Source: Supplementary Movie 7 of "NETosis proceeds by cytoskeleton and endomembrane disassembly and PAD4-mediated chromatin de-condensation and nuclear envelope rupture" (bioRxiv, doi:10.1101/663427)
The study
The authors film human and mouse neutrophils, and neutrophil-like cells differentiated from the human leukaemia line HL-60 (dHL-60), after a stimulus that induces NETosis, the process by which neutrophils expel their DNA. They follow fluorescently marked organelles and cytoskeleton.

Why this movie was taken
To view two layers of the nuclear boundary in the same living dHL-60 cell. Four panels, left to right: DIC; Lap2β-mEmerald (inner nuclear envelope protein); lamin B1-mApple (nuclear lamin meshwork); colour overlay with Lap2β green, lamin B1 red and DNA (SiR-DNA) blue. Spinning-disk confocal, one plane 3 µm above the coverslip, one frame per min, from -8 to 51 min. The printed clock is set to zero at plasma membrane vesicle shedding, not at drug addition; 4 µM ionomycin is present once the "+Ionomycin" label appears. Cyan arrowheads were added by the authors to point out sites of interest. Scale bar 5 µm.

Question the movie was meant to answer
What happens to the inner nuclear envelope and the lamin B1 meshwork after ionomycin, where and when, and how does this relate to the DNA?

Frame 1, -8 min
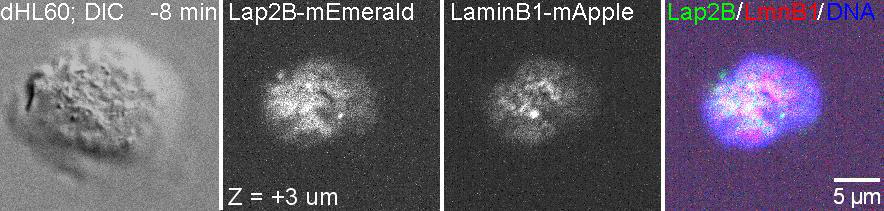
This dHL-60 cell still holds its DNA inside an apparently continuous nuclear boundary. Lap2β spans the inner nuclear membrane and binds both lamin B1 and chromatin, while lamin B1 forms part of the filament meshwork beneath that membrane. Together they tether chromatin and help the nucleus resist force. Granulocytic HL-60 cells are reported to contain very little lamin A/C and little lamin B1 [PMC516025], which should leave the envelope thinly supported and easy to fold; the tagged lamin B1 adds to that small pool. Ionomycin will let calcium flood in; in other work this activates PAD4, which citrullinates histones and loosens chromatin, and calpain, which helps it degrade lamin B1 [PMC6817590]. To leave the cell, DNA must pass the lamina, the nuclear membranes and finally the plasma membrane. The two markers can show whether the first two barriers fail together or in sequence.

No ionomycin label is present yet, so this is the baseline. The cell is attached, with granular cytoplasm, a thin margin and one small ruffle in DIC. DNA fills a broad, slightly indented nucleus, and Lap2β and lamin B1 overlap across it in patches, with a dark groove that is probably a fold between lobes. Patches rather than a sharp rim suggest the optical plane grazes a folded envelope, so weak areas are not evidence of holes. The bright lamin B1 spot is probably a local fold or aggregate.

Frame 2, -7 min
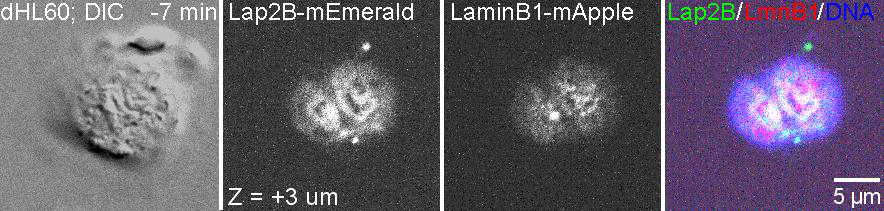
The unstimulated cell is moving, and its soft nucleus changes shape with it while staying closed. There is still no ionomycin label. Within a minute the ruffle has moved to another side of the cell body in DIC, probably because actin polymerisation is now driving protrusion there, as in crawling neutrophils. The nucleus has turned or deformed, and it now shows two broad lobes with an indentation between them.

Lap2β now traces curved bands around darker grooves, which supports the earlier reading of a folded envelope. Lamin B1 follows the same lobes more coarsely and keeps its bright spot, and DNA remains confined to them. The sharper pattern probably reflects new folds entering the fixed optical plane rather than remodelling of the envelope.

A Lap2β spot lies outside the DNA without matching lamin B1. It is probably tagged protein in an ER-derived or other cytoplasmic membrane; with ionomycin not yet present, it is not evidence of drug-induced nuclear envelope breakdown.

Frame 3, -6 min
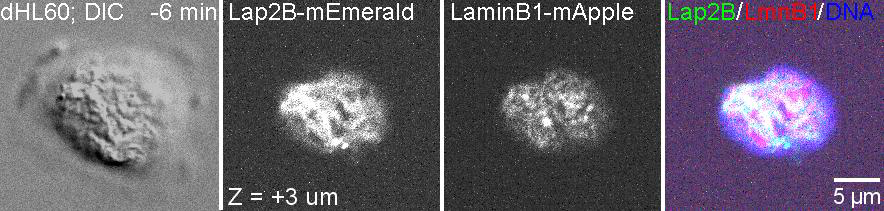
The nucleus keeps deforming as the still-unstimulated cell changes shape, and its boundary appears to hold. No ionomycin label is present. In DIC the granular body has become more oval and the ruffle is gone, leaving a thin, smooth margin. The indentation between the two lobes has become shallower, and one lobe now tapers to a blunt point, probably because cytoskeletal forces are squeezing a soft, lamin A/C-poor nucleus.

Lap2β has brightened across the tapered lobe within a minute, too fast for new protein synthesis. Folded inner membrane has probably gathered in, or moved into, the optical plane. Lamin B1 brightens less there and looks finely speckled, but it still covers the same lobes, so this is not evidence that the layers have separated. DNA stays within the shared outline.

The outlying Lap2β spot is no longer visible, which fits a mobile cytoplasmic membrane that left the plane, while the spot at the nuclear edge persists.

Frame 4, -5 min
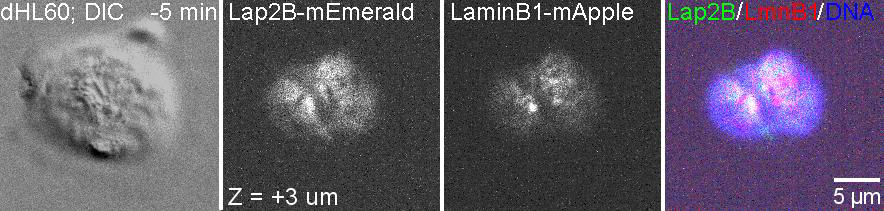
The unstimulated nucleus has relaxed out of its tapered shape into two rounded lobes, and its DNA stays inside one smooth outline. There is still no ionomycin label. In DIC the cell has become rounder, with a softer granular texture and small protrusions at its edge, so cytoskeletal forces on this soft nucleus have probably shifted again.

Lap2β brightness over the formerly tapered lobe has dropped within a minute, and lamin B1 has also dimmed over much of the nucleus. This reversal supports the earlier idea that folded envelope had moved into the optical plane. Both layers now cluster beside a clearer cleft between the lobes, where the envelope probably folds inward. DNA extends past these bright patches, but faint Lap2β still covers much of that area. The plane probably cuts more through the nuclear interior there, so this is not evidence of lamina loss or DNA escape. The Lap2β spot at the nuclear edge has nearly faded, probably by leaving the plane.

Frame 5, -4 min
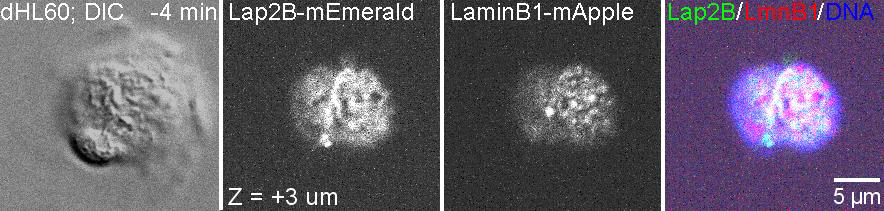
The cell has polarised again, and its soft nucleus has refolded without releasing DNA; there is still no ionomycin label. In DIC a thin, ruffled sheet spreads from one side while a compact, rounded knob bulges on the opposite side. These are probably an actin-driven front and a contractile rear, though the knob could be a bleb.

Lap2β now marks a continuous bright curve along the cleft between the lobes, probably inner membrane on the infolded walls seen edge-on. The Lap2β spot at the nuclear edge is bright again at one end of this curve, with little lamin B1, which supports its earlier dimming as movement out of plane.

Lamin B1 has become conspicuously spotted over one lobe, and some spots have relatively little Lap2β. The layers are therefore not identically distributed even before the drug, probably because lamin B1 is clustered or folded locally, although nuclear movement between exposures could add to the mismatch. Later patchiness alone will not prove lamina breakdown.

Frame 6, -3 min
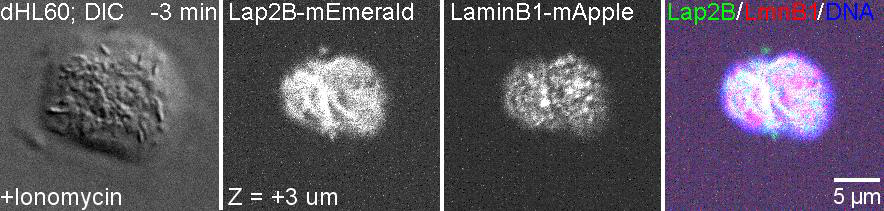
Ionomycin is now present, and within this first interval the cell has lost its crawling polarity while its nucleus stays closed. In DIC the rear knob and one-sided ruffled sheet are gone, and the cell body is broad and angular within a smoother, wider margin. Short rod-like structures, possibly membrane folds or elongated organelles, stand out near its edge, but the DIC image darkened as the drug was added, so part of their prominence may be contrast. Calcium entry probably disrupts the actin asymmetry that maintained front and rear, although this cell also changed shape as quickly before the drug.

Lap2β is stronger across both lobes, especially in curved bands along the cleft, and lamin B1 speckles now cover both lobes rather than mainly one. Because both layers rise together within a minute, more folded envelope has probably entered the plane as the cell changed shape. The speckles predate ionomycin, so they do not show lamina breakdown. DNA remains within the shared outline, with no visible gap or escape; the small Lap2β spot outside it resembles those seen before treatment.

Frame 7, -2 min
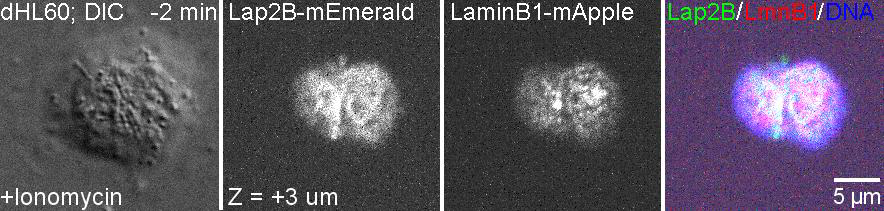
The cell is drawing in and its surface is roughening, while the nucleus beneath keeps two lobes and holds its DNA. In DIC the wide, smooth margin has largely gone, the rod-like structures have given way to rounder granules, and small knobs and short projections fringe the edge. The margin is probably collapsing because its actin support is being lost: in other ionomycin-treated neutrophils actin disassembly always preceded vesicle shedding [PMC7502743]. Nothing here reports actin, so contraction remains possible. The knobs could be small blebs or early vesicles, but retraction fibres would look similar, and the clock places shedding two minutes ahead.

Lap2β still marks the cleft strongly and now loops around a darker centre in one lobe, probably a fold cut in cross-section. Lamin B1 has gathered into brighter spots beside the cleft and within that lobe, while dimming toward the nuclear edge. DNA outlines the lobes more clearly as Lap2β weakens there too. Because both layers fade together, and did so before the drug, a rounding, refolding nucleus explains this better than selective lamina loss.

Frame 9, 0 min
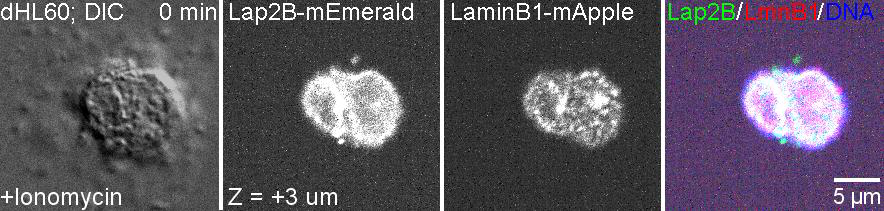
Ionomycin has driven the cell to round up abruptly, and its nucleus has drawn in with it without opening. Most of this happened in the last minute: in DIC the spread margin has withdrawn into a compact, rough-surfaced body, and the DNA outline in this plane has fallen from about 110 to 94 µm². Small bumps now dot the surroundings. These fit the vesicle shedding that sets time zero, probably as calcium weakens cortex-membrane attachment, though some could be remnants left by retraction.

Lap2β has changed from a diffuse patchwork into a bright rim around both lobes and along the cleft. A nucleus released from a flattened cell probably became taller, so the fixed plane now cuts steep walls instead of grazing the folded surface; the brightening need not mean more protein. Lamin B1 partly follows this rim on the smaller lobe but stays speckled across the larger one, so the layers differ more clearly, without proving lamina breakdown. DNA remains within the two-lobed nucleus; its thin outer fringe predates this change and is probably blur. The detached Lap2β spots lack obvious lamin B1 or DNA, suggesting cytoplasmic membrane rather than nuclear fragments.

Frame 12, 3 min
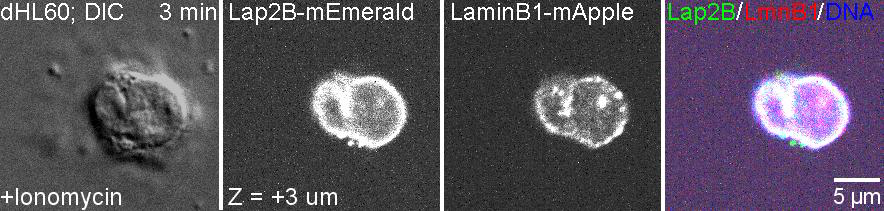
The nucleus has rounded into two smooth lobes with a closed boundary. Most of the change came in the first minute: Lap2β sharpened into a continuous rim, while the fine lamin B1 speckles across the larger lobe gave way to a beaded rim and a few interior spots. Because both layers moved to the edge together, the plane probably now cuts inside a rounder nucleus rather than grazing its folded surface. The nucleus does not swell in this plane: the area inside its Lap2β outline falls slightly, from about 73 to 66 µm² over three minutes. Loss of the cytoskeletal forces that spread the nucleus therefore explains the rounding better than chromatin expansion, unless it grew upward instead.

The interior lamin B1 spot shared Lap2β at 1 min but keeps little by 3 min, so it may be a fold losing membrane or a lamin aggregate. The beaded lamina may be clustering, though no clear gap or DNA escape is visible. Small lamin-poor Lap2β bodies beside the cleft could be ER vesicles or envelope buds. In DIC the coarse granularity has smoothed, perhaps through granule loss or displacement.

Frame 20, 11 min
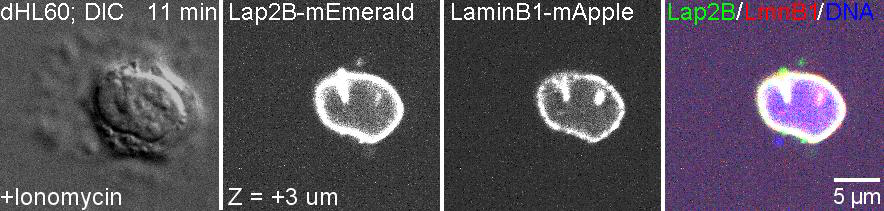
The nucleus is merging its two lobes into a single rounded oval while its boundary stays closed. The outer notch has become shallower, and the Lap2β-marked cleft has narrowed and shortened to a wedge that enters from one side. The nucleus grows more compact rather than larger: its area in this plane falls from about 66 to 61 µm², with the long axis shortening and the short axis nearly constant. Stored folds are therefore being smoothed without any widening here, by loss of cytoskeletal constraint, early chromatin decondensation or both. Lobes also merge before rupture in neutrophils given PMA [PMC6138659]. DNA fills the interior more evenly, which fits decondensation, though fading marker haze would also contribute.

The lamin B1 beads even out, mostly by 6 min, and the rim then stays moderately uneven and closed; changes between single minutes are probably focus. This argues against progressive lamina breakup so far. The Lap2β at the interior lamin B1 spot repeatedly fades and returns, so my earlier idea of membrane loss is weak and an infolding is likelier. In DIC the nuclear outline is clearer, with granules displaced to one side. A faint DNA-positive spot outside comes and goes, without a visible breach.

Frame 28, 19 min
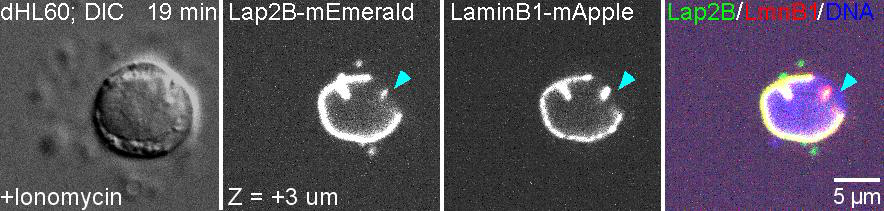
The nucleus has ruptured locally: Lap2β and lamin B1 open together at one site, and DNA bulges through. Up to 16 min the nucleus only became rounder and more compact, with its cleft shrinking to a short wedge inside a closed rim. At 17 min, about 20 min after the drug label appeared, both layers are missing over the same arc, roughly 3–4 µm wide, and DNA already lies just outside it, where there was none a minute earlier. By 19 min the gap is about 5 µm. Neither layer shows an earlier gap, so at this sampling neither visibly fails first.

The rest of the rim stays continuous, arguing against global disassembly. Chromatin swelling is thought to drive such one-sided breaks [PMC6138659]; here it probably pushed on an envelope that had used up its folds, at a spot perhaps weakened by calcium-driven lamin B1 cleavage [PMC6817590]. The interior lamin B1 spot, again with Lap2β at 18 min, lies beside the opening, so a fold there may have been a weak point.

In DIC the cell becomes rounder and smoother and the nuclear outline fades, probably as chromatin and cytoplasm begin to mix. DNA still appears to be held inside the plasma membrane.

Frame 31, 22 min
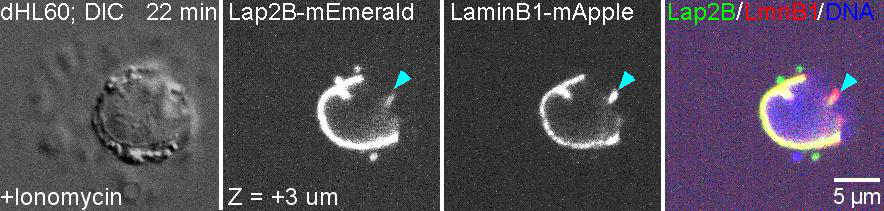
The rupture is widening into a mouth, and between 20 and 21 min DNA spills well into the cytoplasm while the opposite nuclear wall stays intact. The torn edges splay from about 5 to nearly 8 µm apart and the wall beside the lower edge flattens, so the envelope appears to unroll at one site rather than dissolve throughout. Chromatin swelling probably forces it open, and released tension would also let the edges recoil. DNA inside the nucleus dims as haze rises beyond the mouth.

At the opening the two layers begin to differ: the former interior spot moves outward and keeps lamin B1 while its Lap2β fades, and a lamin-rich patch remains where the Lap2β lip has receded. Fragments of lamina may be clinging to chromatin as membrane retracts, though tilt out of the plane could mimic this.

In the same minute the cell loses about a quarter of its DIC contrast and its smooth edge turns faint and granular. The plasma membrane has probably become leaky, letting cytosol escape; in another cell of this study the authors label the same loss as permeabilisation, but there it came before DNA left the nucleus, whereas here it follows the nuclear rupture by about 4 min. The DNA haze still lies about within the cell outline, so this is not yet DNA expulsion.

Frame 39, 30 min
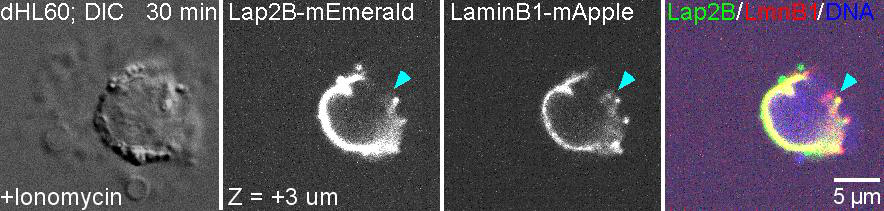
The rupture settles into a lasting open mouth while DNA continues to thin out of the nucleus. The torn edges spread only slowly after about 24 min, and the far nuclear wall survives. DNA signal inside falls by about a third between 22 and 28 min and then levels off, while haze beyond the mouth stays steady. Such a decline that stops suggests DNA diluting through the cytoplasm, including above and below this plane, until pressure is relieved; bleaching alone would not level off.

At the mouth, a hazy sheet carrying both Lap2β and lamin B1 extends from the lower lip toward the former interior spot. It is probably torn envelope tilting through the plane. Its outer points, and the tip of the upper lip, are lamin-rich, which supports lamina fraying beyond the membrane or membrane retracting from it. The spot itself has become compact and contains Lap2β again beside a lamin-rich haze, so its earlier fading was not lasting membrane loss. The opposite mismatch appears from about 28 min, as a lamin-poor Lap2β swelling on the outer face of the wall near the lower lip, perhaps membrane lifting off the lamina.

Lamin B1 dims along the intact wall, through bleaching or slow loss; Lap2β is too bright on this display to compare. In DIC the cell edge facing the mouth is less distinct, but no clear DNA expulsion is visible.

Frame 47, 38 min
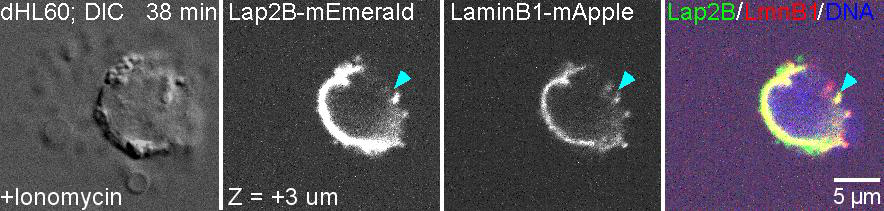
The open nucleus stays mechanically settled for these eight minutes: the mouth stays about 9 µm wide, and Lap2β and lamin B1 remain together along the curved far wall. With pressure probably vented through the hole, little drives the tear further, and the surviving lamina still holds its shape. This again argues for a local rupture rather than progressive disassembly of the envelope.

The main change is on the outer face of the wall near the lower lip, where the lamin-poor Lap2β swelling has grown into lumpy bulges. Inner membrane is probably lifting away from the meshwork there, though ER membrane clinging to the wall could look the same. The torn edges fluctuate without a clear trend: the compact Lap2β spot, the nearby lamin-rich haze and the points on the lower lip shift and flicker, probably as loose flaps tilt through the plane.

DNA level is steady inside the nucleus, with constant faint haze at and beyond the mouth and no growing plume. An open envelope is therefore not enough for visible expulsion in this plane; the cell surface or cortex may still hold chromatin back. A brightly labelled cell drifts past at 33 min without dislodging this one, so it probably remains attached.

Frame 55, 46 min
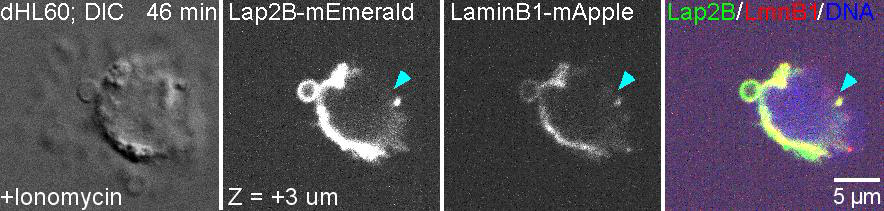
The open nucleus is no longer fully settled: a vesicle appears against its surviving wall, and lamin B1 thins just beside it. At 40 min a faint Lap2β haze appears on the outer side of the far wall; it is a disc at 41 min and by 43 min a ring about 2.4 µm across. It is probably a membrane bleb rising into the plane. It contains no clear DNA, and its lamin B1 is weak but stronger than in the lamin-free Lap2β bodies seen earlier, which favours nuclear envelope carrying a little lamina. A vesicle carrying ER-derived Lap2β remains possible, since DIC shows it outside the main cell outline.

Between 40 and 43 min lamin B1 in the wall beside the ring falls from about the level of the neighbouring lower wall to roughly 60% of it, while Lap2β there stays bright. The lamina is probably weakening locally where membrane blebs outward. At 46 min Lap2β thins there too, a possible second weak point, though the image is softer in that minute.

The far wall looks straighter and the upper lip has gathered into a thick stub, probably as the torn envelope recoils or the lamina softens. DNA haze past the mouth has hardly moved, and there is no expulsion plume.

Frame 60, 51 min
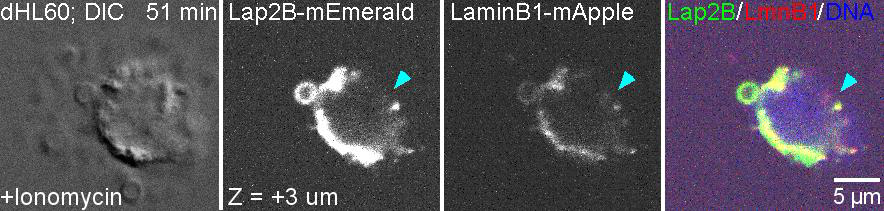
The nucleus ends the movie locally open, with its DNA still mostly held near the cell. Lap2β and lamin B1 still mark most of the far wall together more than 30 min after rupture, so ionomycin has produced a lasting breach rather than global envelope disassembly.

Beside the ring the two layers behave differently. Lap2β thins at 48 min, looks continuous again at 49 and 50, then shows a clear gap at 51; its thin moments coincide with softer DIC images, so focus explains much of this flicker. Lamin B1 there stays low throughout, at about 45–65% of the neighbouring wall even when Lap2β looks continuous, so local lamina thinning is better supported than membrane rupture. A second opening at 51 min is possible but rests on one soft frame.

The Lap2β ring keeps its size, place and faint lamin B1. A similar DIC vesicle below the cell lacks Lap2β, so the ring is not simply shed plasma membrane; an envelope bleb fits best, and an ER vesicle less well. Lamin-rich fragments flicker at the mouth, and DNA haze there forms no plume, so full expulsion is not shown in this plane.

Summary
The inner nuclear membrane and lamina together contain chromatin, and their folds let this nucleus deform. Before ionomycin (-8 to -4 min), the cell changed shape minute by minute while its DNA stayed enclosed. After the drug label appeared (-3 min), the cell lost its protrusions, rounding up amid small shed bodies near 0 min; actin loss probably underlies this, since it precedes shedding in other such cells [PMC7502743]. By 3 min Lap2β and lamin B1 outlined two smooth lobes, which merged into one rounded nucleus by about 16 min. Its area in this plane shrank from about 73 to 57 µm² meanwhile, so folds were smoothed without visible swelling. At 17 min both layers opened over the same arc and DNA was already outside it; the torn edges splayed rapidly to 22 min and slowly after. At 21 min the cell abruptly lost DIC contrast and DNA haze spread through the cytoplasm beyond the mouth. DNA inside kept thinning until about 28 min, then held steady. The mouth stayed open to 51 min while the far wall largely survived, with no clear plume outside the cell.

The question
The movie answers this partly. Inner membrane and lamin B1 meshwork stay closed through 16 min, then both are missing at one site at 17 min; the opening widens from roughly 4 to 8 µm by 22 min. DNA passes through that same site in the same minute, so the local rupture provides its exit from the nucleus. The opposite wall keeps both markers at 22 min and largely at 51 min, arguing against global disassembly. After rupture the layers separate locally: lamin-rich fragments remain at the mouth, while lamin-poor Lap2β bulges grow on the outer wall from about 28 min. One plane each minute cannot show which layer fails first, exclude earlier holes elsewhere, or establish DNA release from the cell.

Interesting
The lobes merge and the nuclear outline shrinks before rupture. Chromatin swelling is thought to break the envelope [PMC6138659], yet no widening is seen here; the nucleus may have grown taller, or pressure may have risen without expansion. I am confident about the outline, less so about the cause. Three-dimensional imaging of nuclear volume and surface area, with a membrane-tension probe and PAD4 inhibition, would test it.

DIC contrast drops at 21 min, about 4 min after nuclear rupture. The plasma membrane probably becomes permeable; in another cell of this study that step came before DNA left the nucleus, so the order may vary between cells. Confidence is moderate; an impermeant dye plus a cytosolic marker would test it.

A Lap2β ring about 2.4 µm wide appears beside the far wall from 40 min, and lamin B1 in the adjoining wall thins from about 41–43 min and stays low. The ring carries faint lamin B1, more than other Lap2β bodies, and no clear DNA. It may be an envelope bleb over a weakened lamina; confidence is low to moderate. Nucleoporin, ER and plasma membrane markers, single-label controls and electron microscopy would identify it.

